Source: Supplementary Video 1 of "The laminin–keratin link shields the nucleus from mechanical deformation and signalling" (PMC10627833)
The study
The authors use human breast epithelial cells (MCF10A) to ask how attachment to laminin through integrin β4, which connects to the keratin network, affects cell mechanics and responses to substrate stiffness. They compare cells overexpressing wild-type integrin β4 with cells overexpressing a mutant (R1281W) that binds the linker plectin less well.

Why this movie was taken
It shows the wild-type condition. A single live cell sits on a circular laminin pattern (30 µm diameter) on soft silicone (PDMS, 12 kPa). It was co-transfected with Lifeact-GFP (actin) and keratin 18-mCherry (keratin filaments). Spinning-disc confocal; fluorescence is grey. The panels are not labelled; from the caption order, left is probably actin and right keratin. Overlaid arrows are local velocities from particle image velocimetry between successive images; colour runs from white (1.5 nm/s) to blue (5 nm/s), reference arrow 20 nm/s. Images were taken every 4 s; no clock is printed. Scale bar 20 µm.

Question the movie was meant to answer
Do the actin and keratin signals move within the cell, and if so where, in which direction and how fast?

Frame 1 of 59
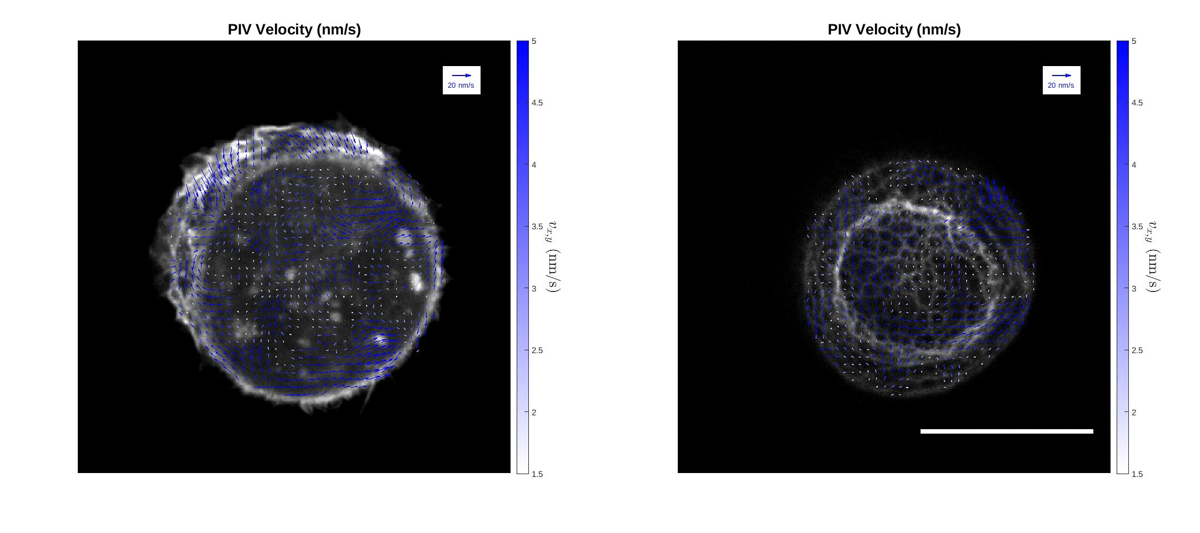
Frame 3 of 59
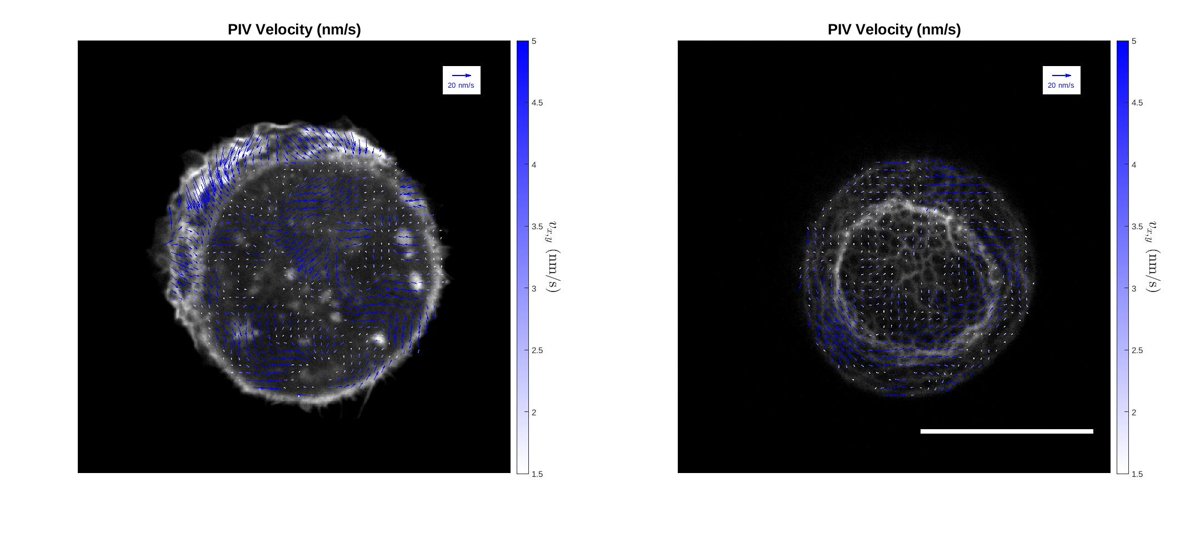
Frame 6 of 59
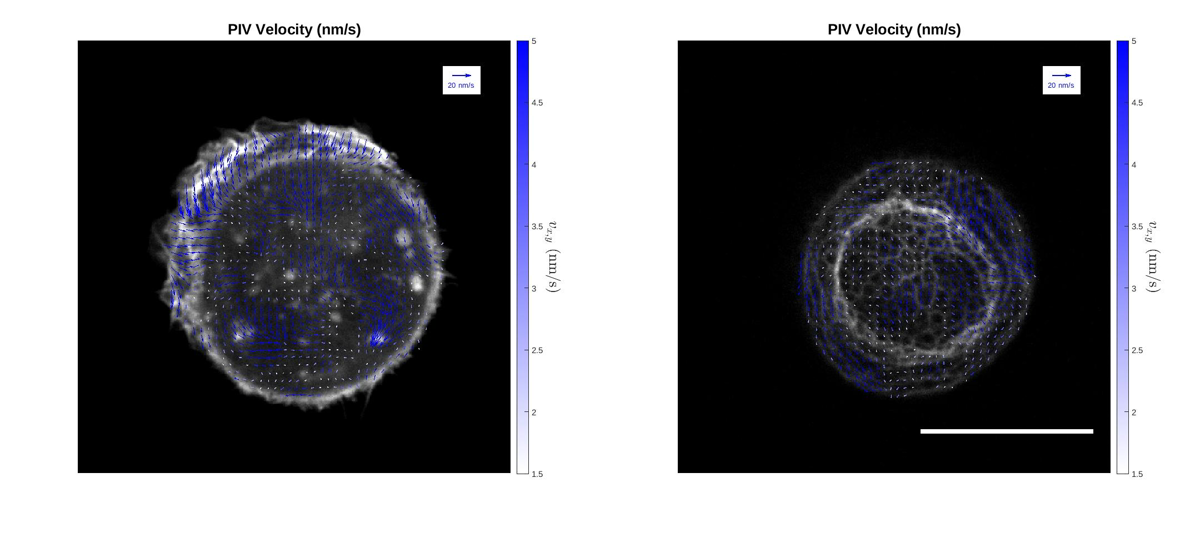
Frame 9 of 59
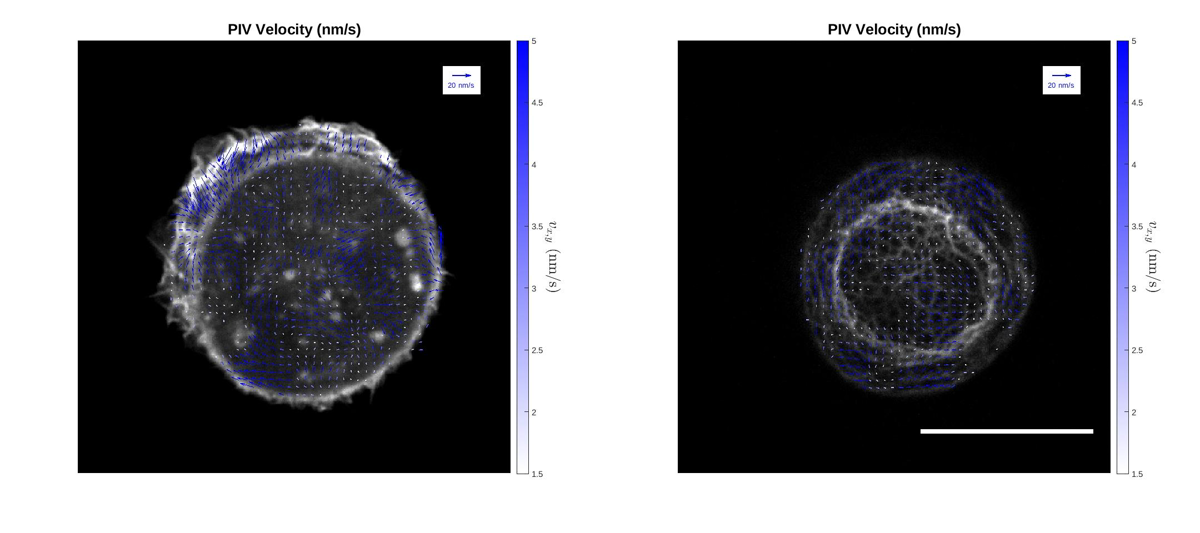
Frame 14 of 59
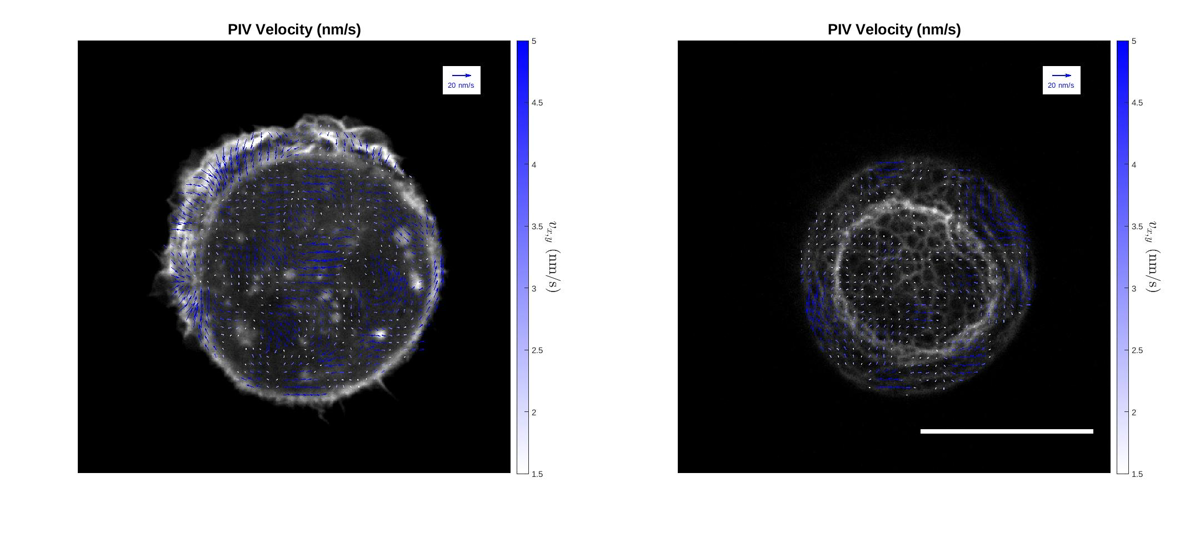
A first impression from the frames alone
Actin folds travel outward as displayed while the velocity arrows point inward, so the movie is probably shown in reverse. Seen: tracked folds move toward the margin at roughly 40–60 nm/s throughout, while ordered arrows at the same places point inward at 10–20 nm/s. In the companion mutant movie, folds and arrows agree on inward. Arrow order is lost when the arc becomes tangled (frames 54–59), which suggests that arrows and images are still paired and that the whole sequence was reversed. Established: ruffles and peripheral actin normally flow inward. Inference: the true motion is retrograde flow, so every 'brightening', 'fading' or 'advance' in this movie may also be reversed. This matters for anyone comparing the wild-type and mutant movies by eye.

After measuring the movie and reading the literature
Wild-type actin images probably play backwards
In the one wild-type video, actin folds along the ruffled rim move outward while the arrows drawn on them, and the paper's own velocity map, point inward, so its actin images were probably exported in reverse time order, although the raw time stamps needed to prove this were not available.

First, what is missing. The test that would settle this, raw time stamps and PIV recomputed on raw frames, could not be run, and a frame-by-frame test of whether arrows still belong to their images was inconclusive for the wild-type video. There is one cell per genotype.

What is seen. At a cell edge, actin normally assembles at the membrane and is carried inward. Along the ruffled arc of the wild-type cell the displayed folds do the opposite: outward in 54 of 54 sectors, 97% of points, in every ten-frame block, at a median of 24 nm/s (checks agree). The first reader's 40-60 nm/s is the fast tail. Arrows on the same arc point inward: 399 of 470 isolated arrows, with a reader that gets the legend arrow right in 59 of 59 frames. So the mismatch is real on the arc. On the opposite rim motion is near zero and only 24 of 68 arrows are inward, so nothing is claimed there.

In the mutant video, the same fold measurement gives inward motion in 40 of 42 arc sectors. Its arrows look inward, but crowding defeated the automatic reading (35 of 59).

What is inferred. Images played backwards explain the mismatch. A clue that uses no arrows agrees: the wild-type edge creeps out and collapses abruptly (0 of 20 arc sectors with positive skew), whereas the mutant edge jumps out and withdraws slowly (15-17 of 16-17 positive), at four thresholds. This could in principle be a genotype or single-cell difference. The paper's Fig. 4i shows apparently the same cell with that arc moving inward, and Fig. 4j reports inward actin flow for n = 12 cells per genotype. With its sign flipped, the measured speed lies in the published retrograde range. True outward actin waves exist in T cells, so genuine outward folds remain possible, at a few per cent.

Against or neutral: the wild-type pairing gave opposite values at adjacent lags that vanished with more smoothing, probably residual arrow pixels. Arrow density matched edge position slightly better in reversed order at lags 8-10, so only the images may be reversed. Intensity gives no clock. The keratin panel is untested.

Conclusion: most likely a presentation artefact of the actin panel of Supplementary Video 1. It does not challenge the paper's inward-flow result, which is what the reversed reading would show. Events in this panel, such as folds emerging, advancing and fading, should not be read in displayed order or compared by eye with Video 2 until the raw time stamps are checked.

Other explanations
1. Arrow sign error with genuinely outward folds (about 4%). For: same mismatch. Against: needs wild-type-only handling; the edge asymmetry is also mirrored (20 of 20 sectors, a check, but n = 1 cell per genotype); Fig. 4i-j inward.
2. Outward dorsal folds over an inward-flowing cortex, with PIV following the cortex (about 5%). For: arrows are slower than the fast folds, and outward actin waves exist in T cells. Against: 97% of coherent structure is outward with no inward component.
3. Aliasing at 4 s (under 1%). Against: folds move about 0.1 µm per frame; lags 1, 2 and 3 agree.
4. Drift or overlay artefact (under 1%). Against: outward over 160 degrees of arc while the opposite rim is near 0; translation cannot do that.
5. Arrows paired with the wrong frames, image order correct (about 2%). For: pairing unproven. Against: folds are outward in all blocks, so no shift gives inward arrows.

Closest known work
Nearest: PMC10627833 (the source, opened): plots inward actin flow for this condition; same direction as the arrows, opposite to the displayed images. PMC2535565 (opened): lamellipodial retrograde flow 0.5-7 µm/min (8-117 nm/s) in other cell types; the sign-flipped 24 nm/s fits. PMC3914813 (opened, passages): model of protrusion-retraction cycles in epithelial cells; passages read give no edge-skew standard. PMC12936205 (opened, passages): genuine outward actin waves in T cells; precedent for rival 2 only. PMC4289068 (not opened, abstract seen): circular dorsal ruffles on patterned fibroblasts. What is left as new: only that this supplementary video's actin images disagree with its own arrows and figure; no new biology.

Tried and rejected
Arrow reading by per-node matching and lattice-folded templates: unreliable for overlapping long arrows (a check gave only 50-80% inward at the wild-type rim). Replaced by isolated-arrow heads, validated on the legend, which still fails in the mutant. Interior flow-arrow pairing, same and reversed order, both channels: recovers a synthetic 0.3 px shift (0.31-0.32), and in the mutant peaks at the previous pair (0.044-0.060, SE about 0.015), but is inconclusive for the wild-type. Arrow density against edge: same order within the shifted null; reversed order slightly above it at lags 8-10. Bleaching or noise clock: no usable trend. First reader's loss of arrow order at frames 54-59: only 13 isolated arrows remain in frames 51-59, 69% inward, too few to judge.

